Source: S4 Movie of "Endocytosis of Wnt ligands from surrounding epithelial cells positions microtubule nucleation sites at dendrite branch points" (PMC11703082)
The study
The authors use live imaging and genetics in Drosophila larvae to ask how Wnt signalling and endocytosis relate to microtubule nucleation in the dendrites of ddaE, a Class I dendritic arborization sensory neuron in the body wall.

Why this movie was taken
It follows tagged clathrin over a longer period than the authors' other movies, which last minutes. It shows the main trunk of a ddaE dendrite, with side branches, in a living larva; no mutation, RNAi or injury is mentioned. The 221-Gal4 driver expresses UAS-GFP-Clc (green), GFP-tagged clathrin light chain, a marker used to follow clathrin-mediated endocytosis. The larva's middle segments were glued to a coverslip (LarvaSPA method), with head and tail free to move. Single panel; each frame is a maximum projection of a confocal Z-stack (63x objective), one every 3 min, 31 frames, with the printed clock running from 0 to 90 min. Scale bar 5 µm. White arrowheads were added by the authors to point to selected GFP-Clc puncta.

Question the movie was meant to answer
Where is GFP-Clc signal found in the dendrite, and how does it behave over 90 min?

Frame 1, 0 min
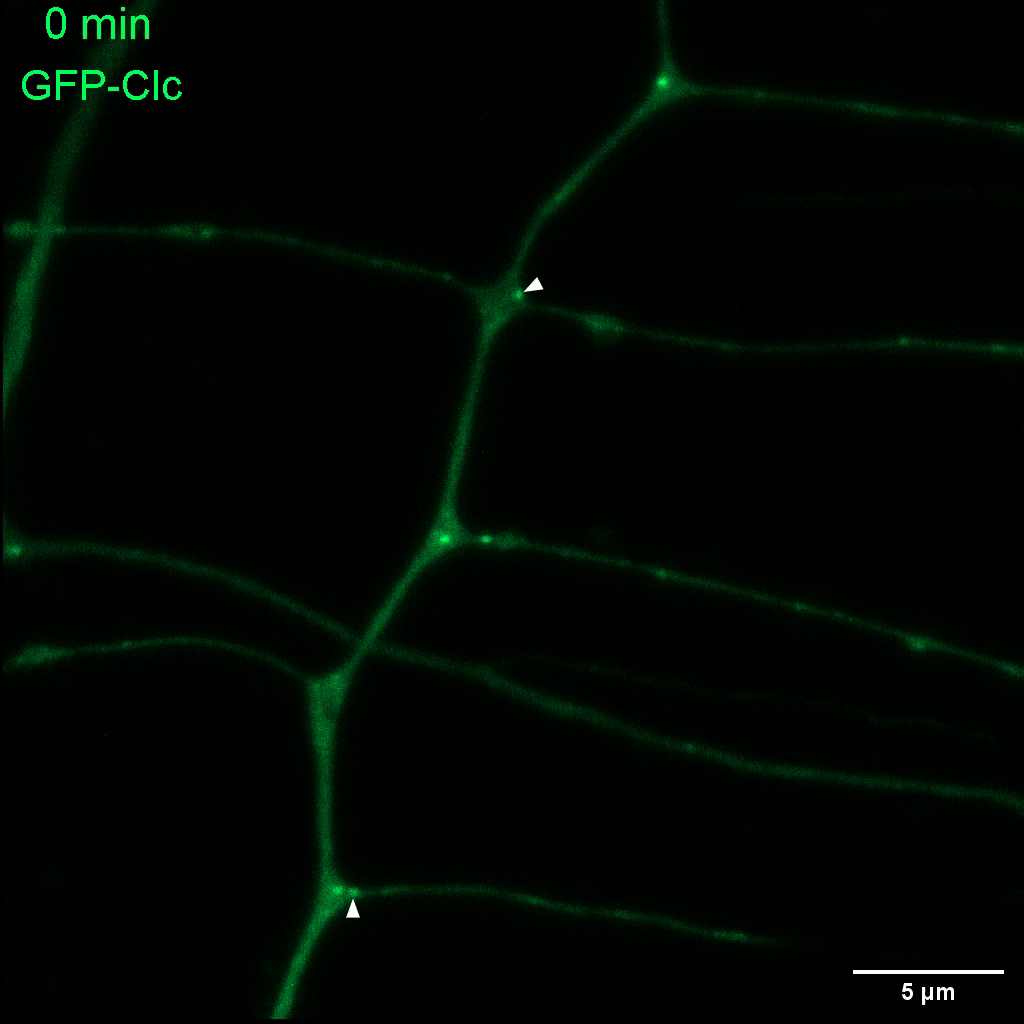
The ddaE neuron spreads a comb-like dendrite beneath the larval epidermis, with a main trunk giving off thin side branches. Clathrin, built from heavy and light chains, cycles between a soluble cytosolic pool and coats that bend membrane into vesicles, mostly at the plasma membrane but also on endosomes and Golgi-derived membranes. In earlier work on these neurons, Wnt signalling proteins and endosomes at branch points were linked to local microtubule nucleation, so where clathrin gathers matters. In other cells, single clathrin pits usually last tens of seconds to a couple of minutes. At one stack every 3 min, the movie is therefore suited to asking whether clathrin sites persist, rather than following each pit.

At the start, GFP-Clc faintly fills the trunk and branches, probably the unassembled pool, which looks stronger where the dendrite is thicker. Against it, compact puncta mark clathrin concentrated at several trunk branch points and, in places, just inside the base of a side branch, including the two arrowheaded sites. The junction midway down the lower trunk lacks a comparably bright spot, so enrichment is not uniform. Weaker spots and swellings dot the side branches, where local widening could also raise the signal. One frame cannot show whether any punctum is actively internalising membrane.

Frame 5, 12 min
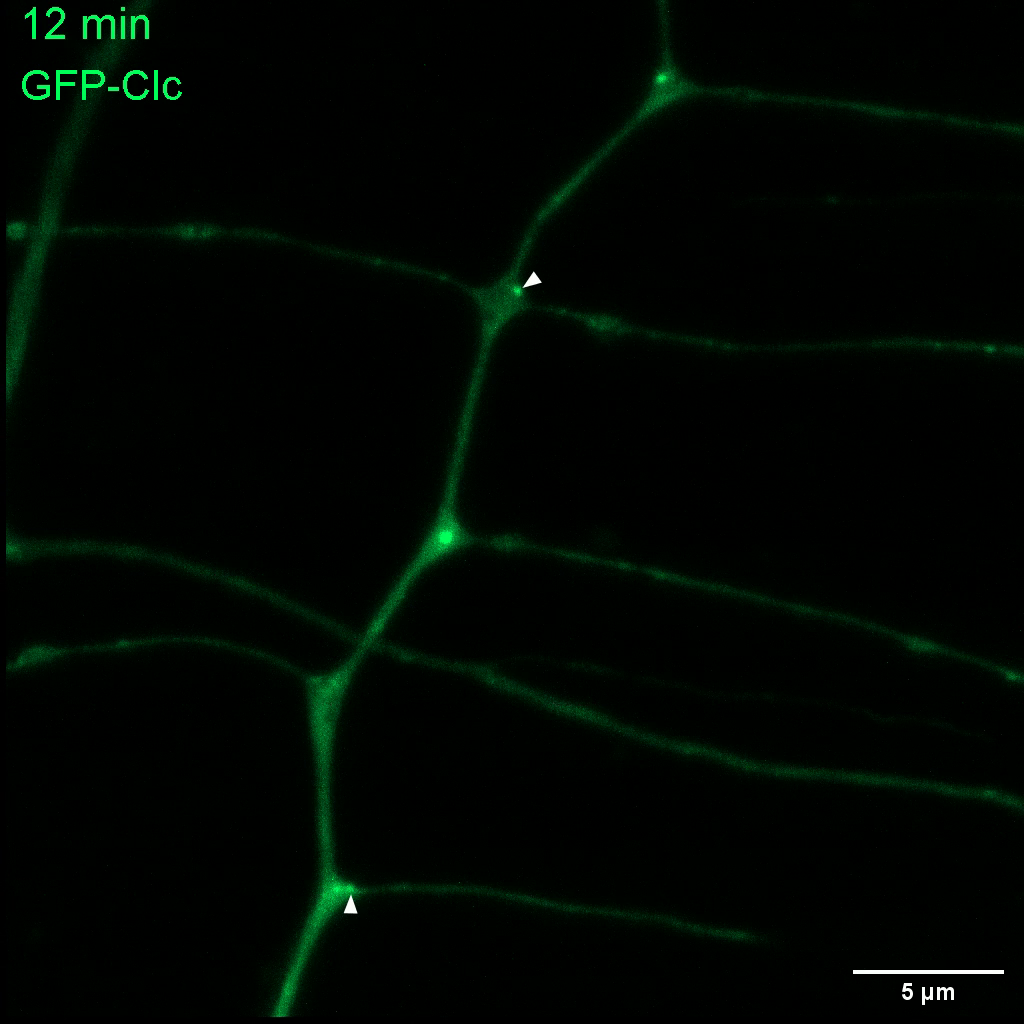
Clathrin stays concentrated at particular branch points for 12 min, yet it is being rearranged within them. Both arrowheaded puncta are present at every 3-min sample, whereas single pits in cultured cells last about 1 min on average [PMC2731173]. In another ddaE movie of this study, stationary clathrin puncta overlap the adaptor AP-2, which is not directed to intracellular membranes [PMC2731173]. Each site here is therefore probably a plasma-membrane hotspot where pits repeatedly form, or a long-lived coated patch; an endosome is possible but less likely.

The middle junction changes most. The punctum about 1.4 µm away inside its side branch at the start is replaced by one at the junction's edge by 3 min, beside the bright junction spot at 6 min. By 9 min a single, brighter spot remains, and it persists at 12 min. The simplest reading is that a clathrin-bearing vesicle moved toward the trunk and joined the resident structure. Fusion is unproven: the projection could overlay two structures, or one could have disassembled while the other recruited clathrin.

The lower arrowheaded site is itself a pair, with a second spot about 0.5 µm toward the trunk. The arrowheaded member is no brighter than its neighbour until 9 min, when it dominates; both are distinct again at 12.

The dim lower junction gains small puncta at 6 and 9 min, and the one at its side-branch base fades by about half at 12, so clathrin's hold differs between branch points.

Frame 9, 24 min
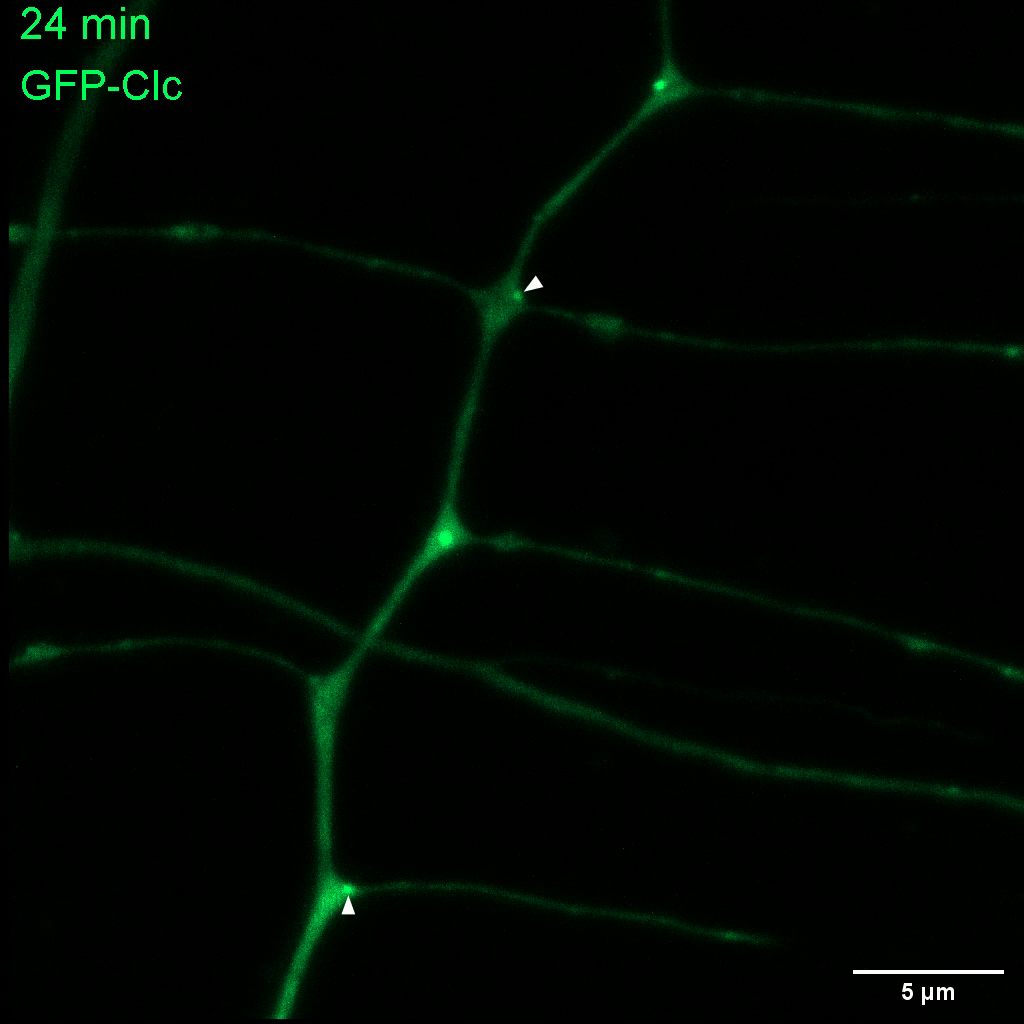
The neuron keeps clathrin at the same branch points through 24 min, and the middle junction gathers more of it. Its single spot goes on growing after the second punctum is gone: by 21 min its signal above the surroundings is about twice that at the start, and it covers roughly three times the area, before shrinking somewhat at 24. A merger by 9 min would not account for growth this late, so more clathrin probably assembles there, though the junction around it also brightens and focus may contribute.

Both arrowheaded puncta remain at every sample, as does the one at the uppermost junction. The upper arrowheaded punctum varies in brightness, which could reflect clathrin exchange or small changes in focus. Beside the lower arrowheaded punctum, a trunk-side patch is distinct at 12 and 21 min and harder to resolve between and after. At the dim junction, a small spot keeps recurring at the side-branch base, clearest at 15 and 21 min and weaker by 24.

Clathrin is therefore probably retained by something lasting at certain junctions, most likely a membrane patch that repeatedly forms pits. In another ddaE neuron of this study, a bleached stationary punctum regained most of its clathrin within about a minute, and much less when dynamin was blocked, so a lasting site need not hold the same clathrin molecules.

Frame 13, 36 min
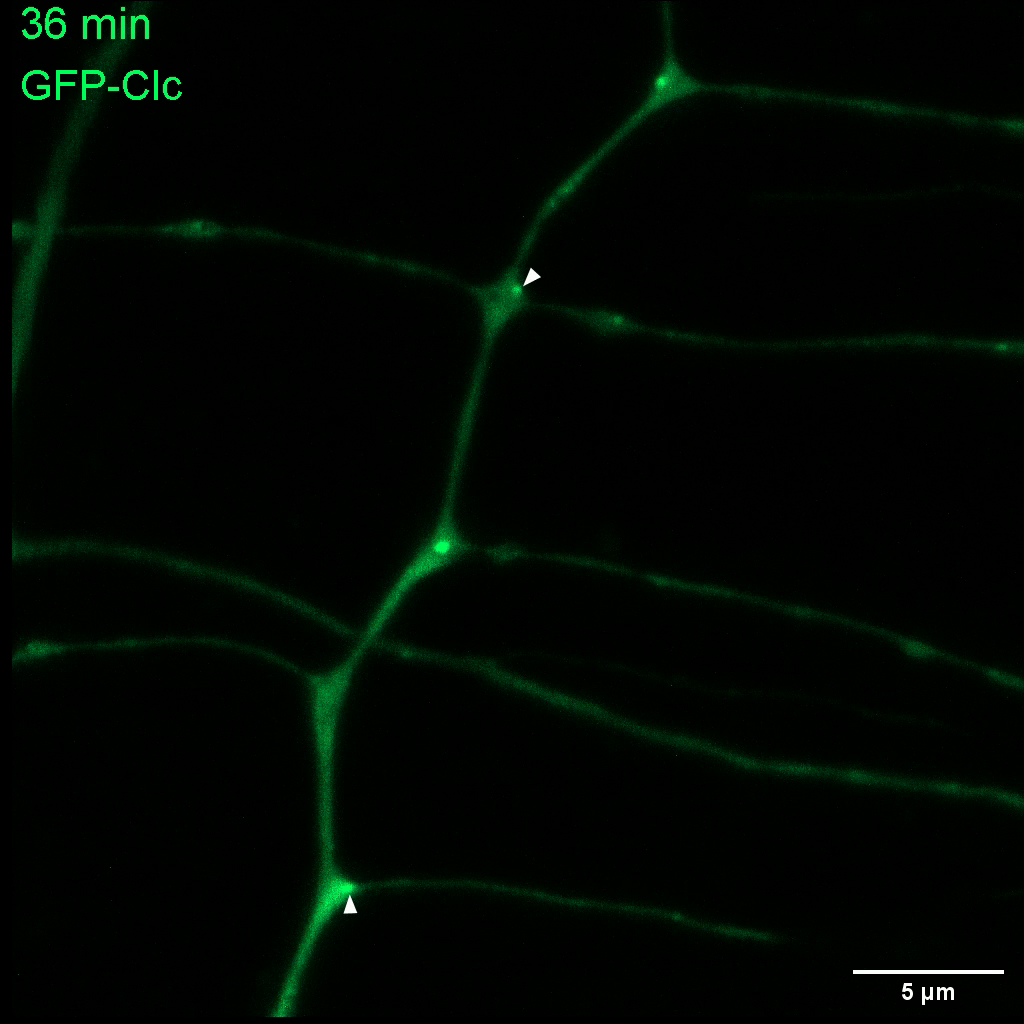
The ddaE neuron keeps clathrin concentrated at the same junctions through 36 min, so these sites have now lasted many times longer than a typical single pit. Both arrowheaded puncta and the uppermost one recur at every sample. The middle junction keeps one dominant spot, broad at 27 min and smaller by 36, when it is slightly elongated, with no clear separation of a second structure.

The lower arrowheaded junction shows that a lasting site is not static. A trunk-side patch stands out at 30 min while the arrowheaded punctum looks weaker; by 33 min the punctum dominates again. This patch lies about 0.8 µm from the punctum, compared with about 0.45 µm at 21 min, so the trunk side probably forms clathrin patches at more than one place. Clathrin could be exchanging between neighbouring membranes, or the structures could be changing independently, including in focus.

Away from the junctions, clathrin gathers more briefly. The swelling on the side branch beyond the upper arrowheaded junction gains a compact spot from 27 min, brightest at 33 to 36 min, which widening alone would not readily explain. It is probably local coat assembly or an arriving clathrin-bearing vesicle. The dim junction's weak spot recurs at the same side-branch base, clearest at 27 and 33 min, so even this junction has a preferred site.

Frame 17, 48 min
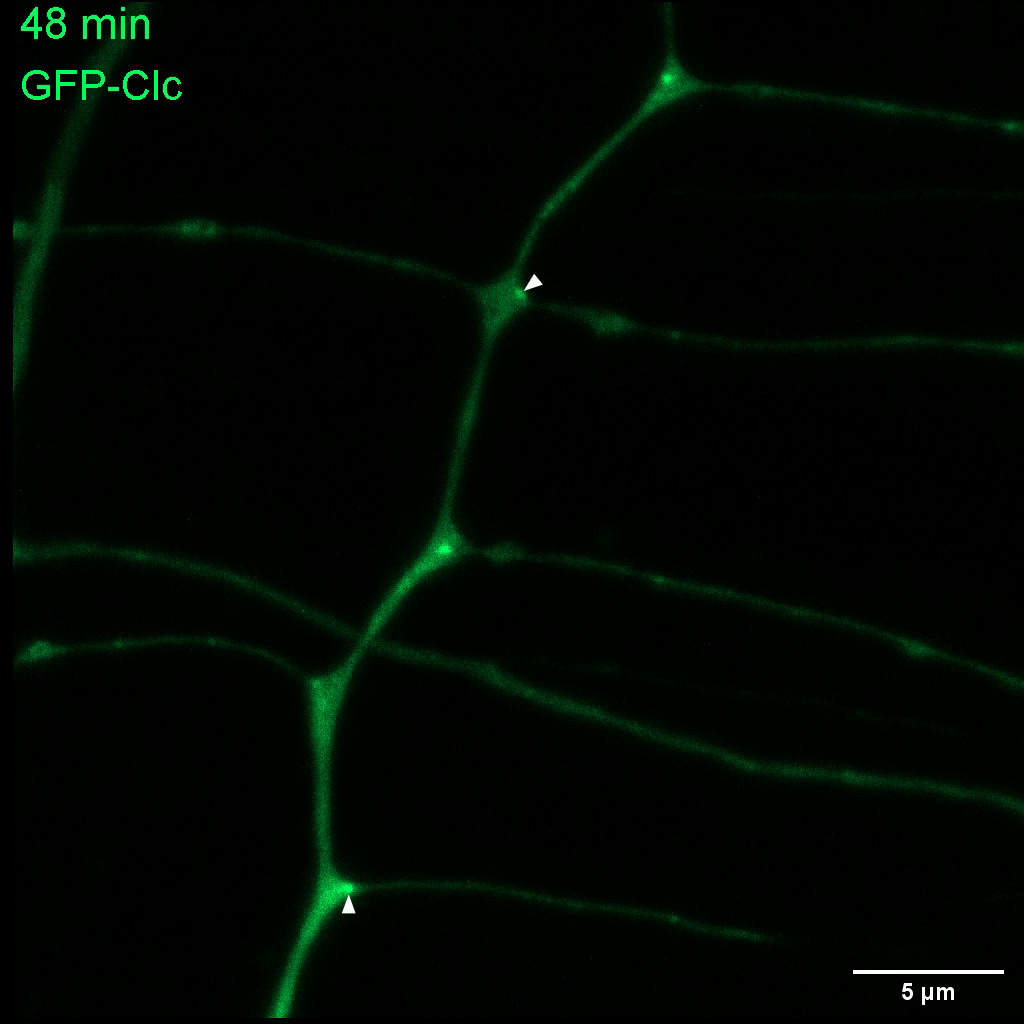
The ddaE neuron still retains clathrin at the same junctions through 48 min. Both arrowheaded puncta and the uppermost one recur at every sample, though the upper arrowheaded punctum is weak at 48 min. The middle junction's single spot is markedly elongated at 39 min, rounder at 42 and smaller and dimmer by 48, without a second structure clearly separating. Several closely packed pits turning over could do this, as could a single coated structure changing shape or orientation; focus may add to the brightness changes.

The side-branch swelling beyond the upper arrowheaded junction loses its compact spot by 48 min while the swelling itself remains. A weaker spot shows at the opposite end of the swelling at 45 min only. Clathrin there probably disassembled or left on a vesicle, so these accumulations were brief.

Persistence is not exclusive to junctions with bright puncta, however. A small, weak spot far out on the lowest side branch stays in place throughout this interval, and the faint spot at the dim junction's side-branch base is again clear at 42 and 48. The bright junction puncta hold more clathrin, but some weak sites also last.

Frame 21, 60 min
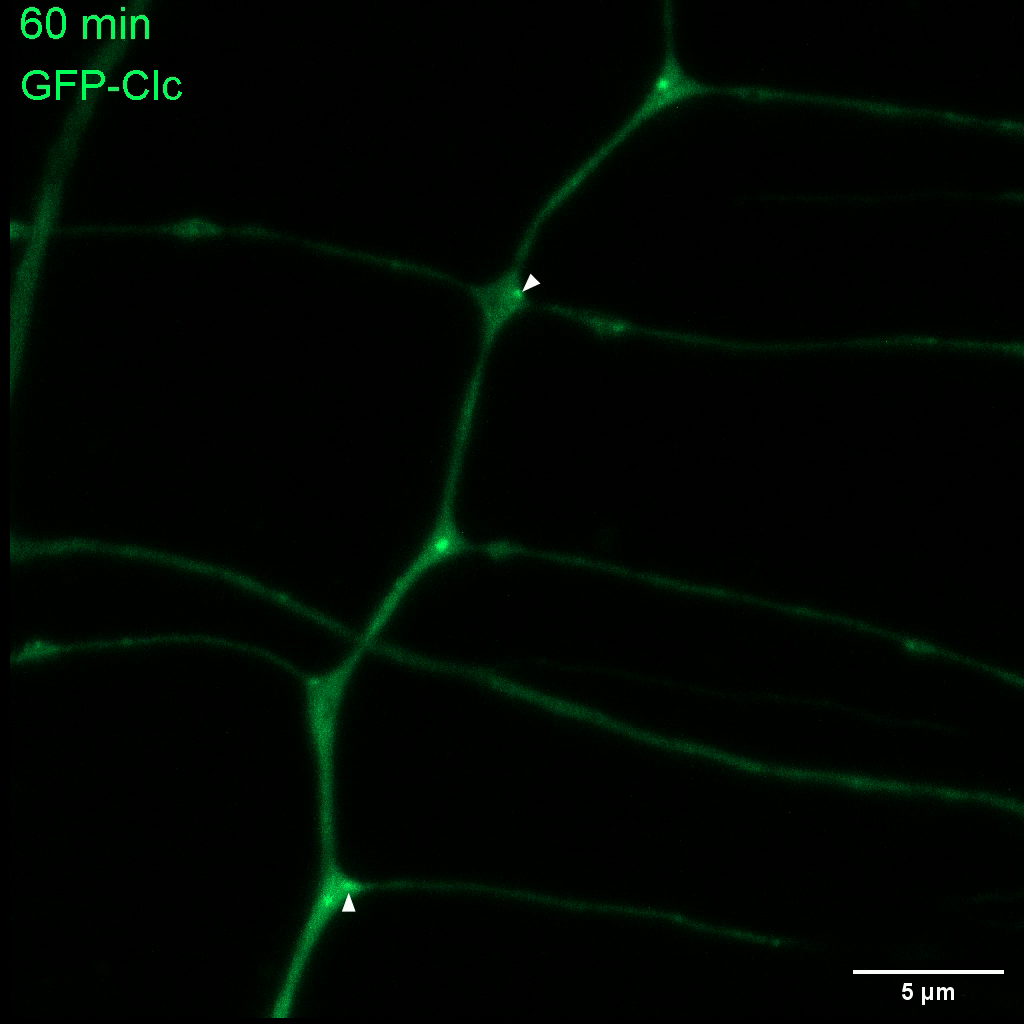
The ddaE neuron keeps clathrin at the same junctions through 60 min, but the middle junction now shows that one lasting spot can contain more than one structure. Its punctum brightens at 51 min, resolves into two parts about 0.3 µm apart at 54, and is a single compact, bright spot again at 57 and 60. Neighbouring pits or patches that gain and lose clathrin separately could look like this, as could coated domains on one structure; changing orientation or focus could also do it. The earlier "merger" may therefore have been close clustering rather than fusion. In another ddaE movie of this study, a single branch point holds several stationary puncta side by side.

At the lower arrowheaded junction, a trunk-side patch is distinct at 60 min, about 0.9 µm from the weakened arrowheaded punctum. This resembles the 30-min pattern, when the patch was similarly distant. Both places probably recruit clathrin repeatedly, though exchange between them is unproven.

The side-branch swelling beyond the upper arrowheaded junction regains a compact spot by 57 to 60 min, so clathrin can return to a site it left. The upper arrowheaded punctum persists, small and fairly weak at 51 and stronger by 57.

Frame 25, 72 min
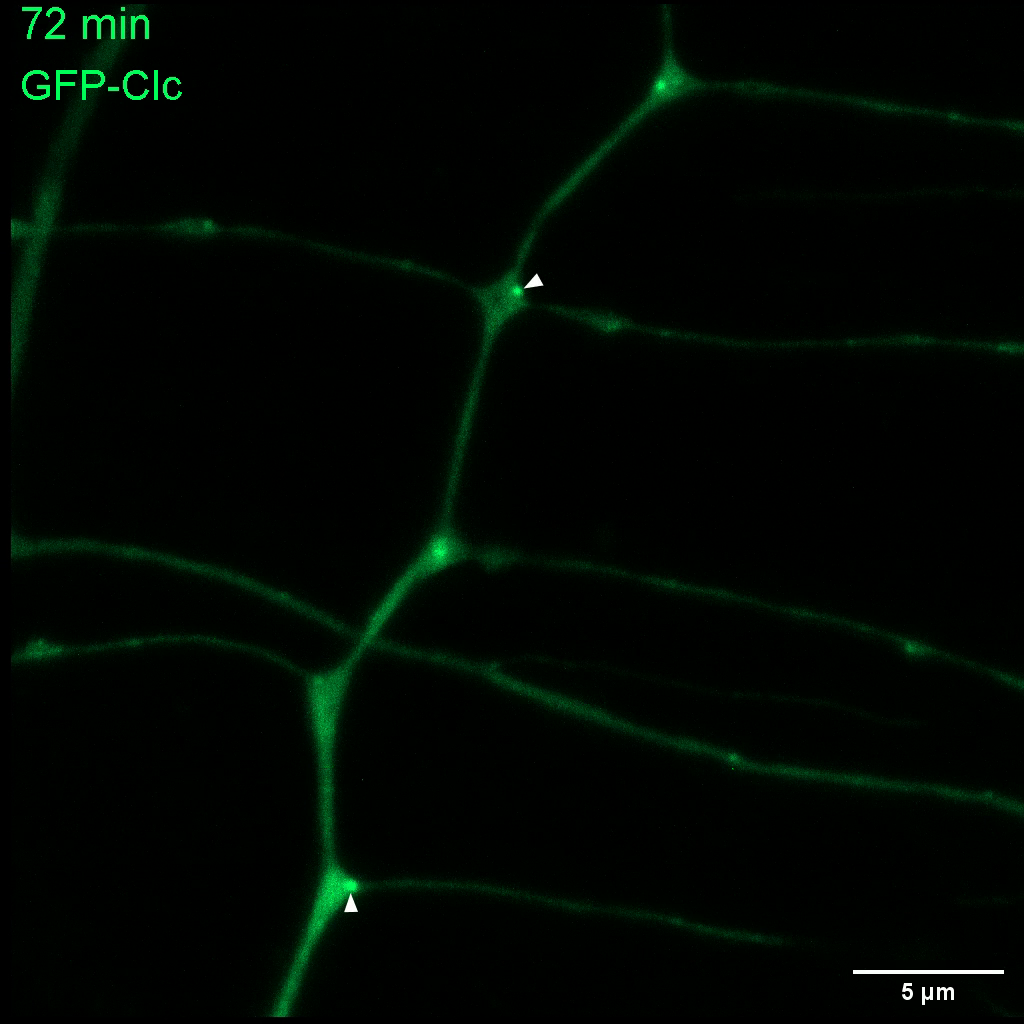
The ddaE neuron still retains clathrin at the same junctions through 72 min, while the amount and arrangement at each site keep shifting. At the lower arrowheaded junction, the punctum regains its brightness by 63 min. Punctum and trunk-side patch are hard to separate at 66 to 69 min, and by 72 min the punctum stands out alone. This second return to dominance supports repeated recruitment at a fixed site, without showing where the clathrin comes from. The upper arrowheaded punctum also strengthens by 72 min, so its earlier dimness was not progressive loss.

The uppermost punctum shifts by about 0.3 µm toward the lower trunk by 66 min and stays there through 72. The middle junction's spot again resolves into two parts at 63 min. At 66 it is compact, but a broad, weaker patch lies about 0.7 µm down the trunk; it is compact at 69 and diffuse at 72. Clustered structures rearranging, or focus, could explain this.

Away from the trunk junctions, the swelling beyond the upper arrowheaded junction keeps its spot at 63 min, dims at 66, brightens again at 69 and weakens by 72. A compact spot is plain by 72 min on the process crossing the trunk, where there was only a hint at 69. Local assembly or an arriving vesicle could explain it; 3-min sampling cannot trace its origin.

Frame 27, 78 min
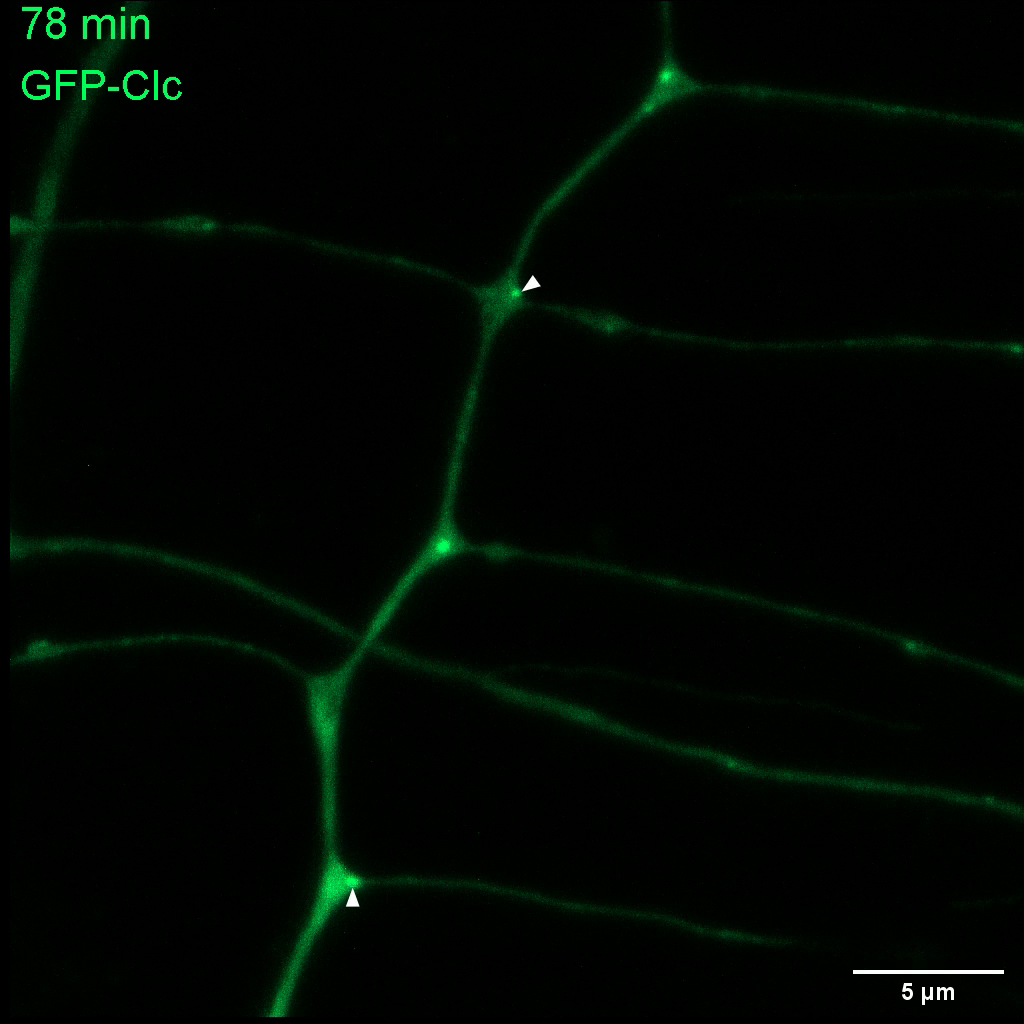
The ddaE neuron keeps clathrin at its established junctions through 78 min, but the uppermost site shows that clathrin can change position within a junction it continues to occupy. Its punctum sits near the lower trunk-side corner at 72 min, but by 75 min the bright spot lies about 0.5 to 0.6 µm away, near the opposite trunk exit, where it remains at 78. This is closer to where it sat early in the movie than to its place at 66 to 72 min. A weaker spot also appears on the trunk just below the junction, plain at 78. One coated site could have faded as another formed, or a clathrin-bearing structure could have shifted within the junction. Either way, the junction seems to retain clathrin without fixing it to one exact position.

The middle junction's diffuse surround gives way to one compact, bright spot at 75 and 78 min. Both arrowheaded puncta persist, the upper one slightly dimmer by 78. The recent spot on the crossing process stays compact and only modestly weaker, so this site has now lasted longer than a typical pit.

